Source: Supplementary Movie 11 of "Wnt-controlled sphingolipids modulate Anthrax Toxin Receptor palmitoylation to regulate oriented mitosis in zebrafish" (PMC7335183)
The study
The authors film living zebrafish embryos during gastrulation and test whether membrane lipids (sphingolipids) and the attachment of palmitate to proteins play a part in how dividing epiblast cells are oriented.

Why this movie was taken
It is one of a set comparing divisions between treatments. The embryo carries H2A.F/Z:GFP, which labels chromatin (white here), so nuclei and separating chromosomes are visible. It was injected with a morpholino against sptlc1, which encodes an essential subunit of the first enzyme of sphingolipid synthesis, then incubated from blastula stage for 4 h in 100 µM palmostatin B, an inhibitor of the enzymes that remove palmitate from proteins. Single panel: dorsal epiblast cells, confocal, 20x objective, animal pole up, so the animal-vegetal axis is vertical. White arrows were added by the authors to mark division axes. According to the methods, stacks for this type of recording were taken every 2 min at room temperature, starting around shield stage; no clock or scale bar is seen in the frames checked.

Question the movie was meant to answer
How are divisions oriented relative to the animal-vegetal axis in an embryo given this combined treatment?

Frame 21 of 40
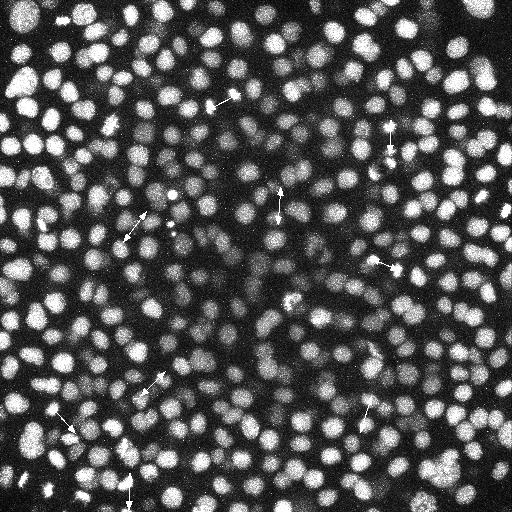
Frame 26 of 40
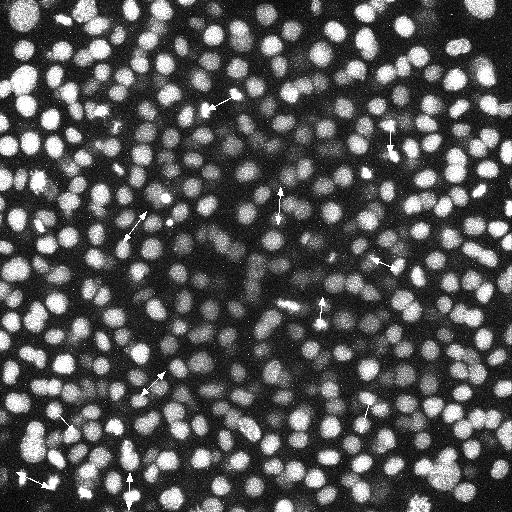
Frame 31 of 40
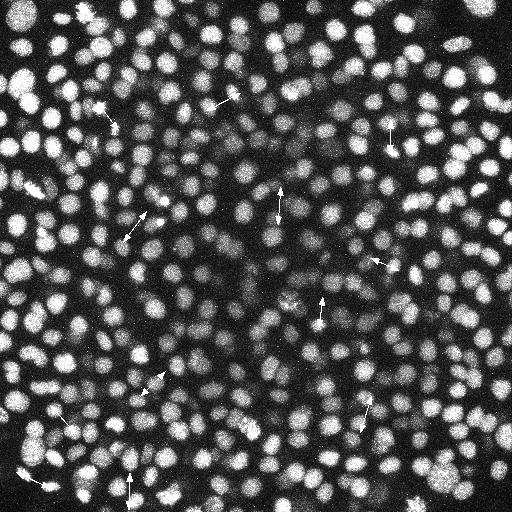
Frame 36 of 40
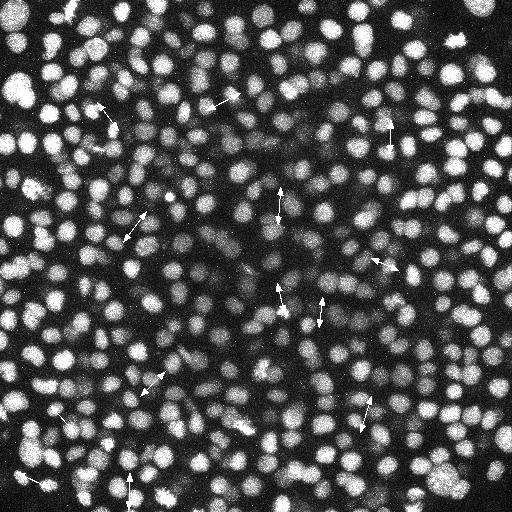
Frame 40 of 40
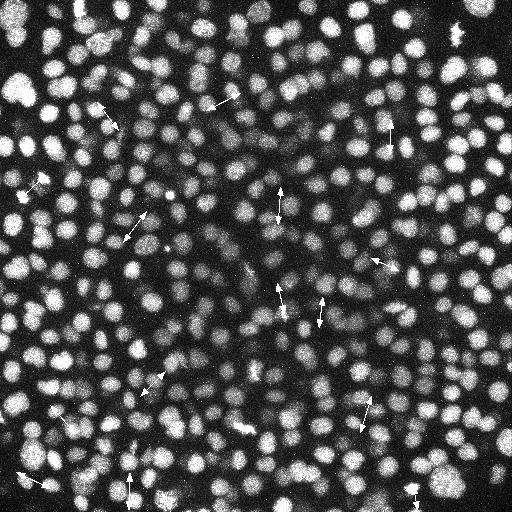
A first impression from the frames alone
Post-anaphase turning goes mostly away from the animal-vegetal axis. Seen in the frames, using angles from the notes: after the sister chromatin masses part, four cells turn away from the axis (about 25 to 60, 47 to 63, 30 to 45 and 29 to 46 degrees). One turns toward it (about 22 to 1). The treated cells therefore lie closer to the axis at anaphase onset than when separation ends. Inference: a cue that positions the metaphase spindle may persist while the holding of that position during elongation is weak, or crowding may deflect the elongating cell. In mouse epidermis oblique anaphases are reoriented after onset (PMC6959978), which makes a late step plausible here. Only conspicuous turners were followed and depth tilt is unmeasured, so the direction bias rests on few cells. An angle scored at the first split would also give a different answer from one scored at the end.

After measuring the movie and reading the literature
Late turns of dividing cells show no bias
A few cells in this treated fish embryo do swing their division axis after the chromosomes separate, but of 13 divisions that could be followed cleanly three swung away from the head-to-tail axis, three swung toward it and seven stayed put, and control embryos also show swings both ways.

Tests the claim needs first: 3D angles, scoring blind to treatment, and membranes could not be had from these files. Scoring all divisions and comparing controls could be done, and came out against it.

The claim was that in an embryo lacking sptlc1 and given palmostatin B, dividing epiblast cells sit closer to the animal-vegetal axis when chromosomes part than when separation ends. I searched for divisions with a direction-blind detector plus inspection and tracked sister chromatin masses with the authors' arrows masked.

What is seen: the right-edge cell swings from 30 to about 60 degrees over four frames, the animal-side cell from 45 to 63 and the right-hand cell from 40 to 54. The animal-left cell only wobbles. Cells turning toward the axis were overlooked: one at the vegetal edge goes from 23 to 5, one at lower left from 53 to the low 30s. Of 13 clean divisions, three turn away by more than 8 degrees, three toward, seven stay; the mean is 40 at both stages (p=0.99). This depends a little on the window: from one frame after the split, or 8-10 frames on, the count is five away to three toward, with mean shifts of only 1-2 degrees. From the metaphase plate it is one to four. Adding doubtful tracks gives three to five. None is a significant bias.

Control, rescue, morphant and mutant movies also contain turns both ways. The rescue movie, where divisions are aligned, gives six and six, or four and one from the next frame. These were sampled through the authors' arrows, unlike the main movie; an automatic count without arrows found no bias but admits many false pairs. Movies 5 and 8 are the same recording, so there is one control.

The best account is selection from two-sided turning, with error in the first-split angle, when sisters are 10-19 pixels apart. The negative correlation between plate-to-split and split-to-late changes fits that. Crowding and depth tilt are untested. A general overshoot of metaphase rotation is not supported (r=0.06).

The paper's figures for this treatment (Fig. 7, Supplementary Fig. 7) give one angle per division and body length. Its spindle traces already fluctuate after the directed episode. Reorientation after anaphase onset is known in mouse epidermis, where it is corrective. With one treated embryo, a mean shift below about 8 degrees remains possible.

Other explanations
1) Weak holding of the axis during elongation, specific to the treatment (reader). For: 3 clear away turns, 5/3 in two windows. Against: 3/3 in the main window, no net change, similar turns in controls. About 5%.
2) Real late turning with no preferred direction, from crowding or neighbours, in all conditions. For: smooth multi-frame turns, e.g. right-edge cell 30 to 63 over 4 frames. Untested: no membrane label. Compatible with the best explanation; about even odds as the cause of the large turns.
3) Depth tilt changing the projected angle. For: sisters are 10-19 px apart at the first split frame and one sometimes fades (318,315, frames 25-30). Against: both sisters of the clearest turners stay bright. Untestable in a single projected panel.
4) Metaphase rotation carrying on past the axis. For: 1 cell, (224,107), whose plate and axis rotate in one sense over frames 14-21. Against: metaphase and later turns uncorrelated over 65 divisions (r=0.06, same sign 38%). Under 5% as a general rule.

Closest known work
PMC6959978 (opened, passages): mouse epidermis; 30-40% of divisions enter anaphase oblique and reorient within about an hour. Same: axis can change after anaphase onset. Differs: corrective and directional relative to the basement membrane; here no net direction, in the tissue plane.
PMC7335183 (source, opened): spindle-angle traces in Supplementary Figs 2 and 6 fluctuate after the directed episode. Left as new: only a chromatin-based count of two-sided late turns (3/3/7 of 13), a small descriptive addition.
PMC4169663 (not opened): review suggesting an anaphase activity of NuMA and dynein; lead only.
PMC11165716 (not opened): stress reorients fly divisions in metaphase; lead for the crowding rival.
The 2013 Antxr2a spindle paper was not returned by search and not read.

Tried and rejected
Drift and repeated frames: absent. Arrow overlays: masked. First arrow extraction failed in two coloured movies, redone. Wrong or truncated tracks excluded by eye, not blind. Mutant movie: the first count included bad tracks and leaned 4/3, cleaned 2/3. Fully automatic detection in all movies, to remove arrow selection: away/toward/flat main 3/2/13, control 2/6/29, rescue 7/6/17, morphant 5/3/21, mutant 5/7/19, all p≥0.14; it starts late, misses several true divisions and admits many non-dividing neighbours, so it is weak support only. Plate to late: mean -2 deg, 11 cells. Momentum from metaphase rotation: r=0.06, rejected.

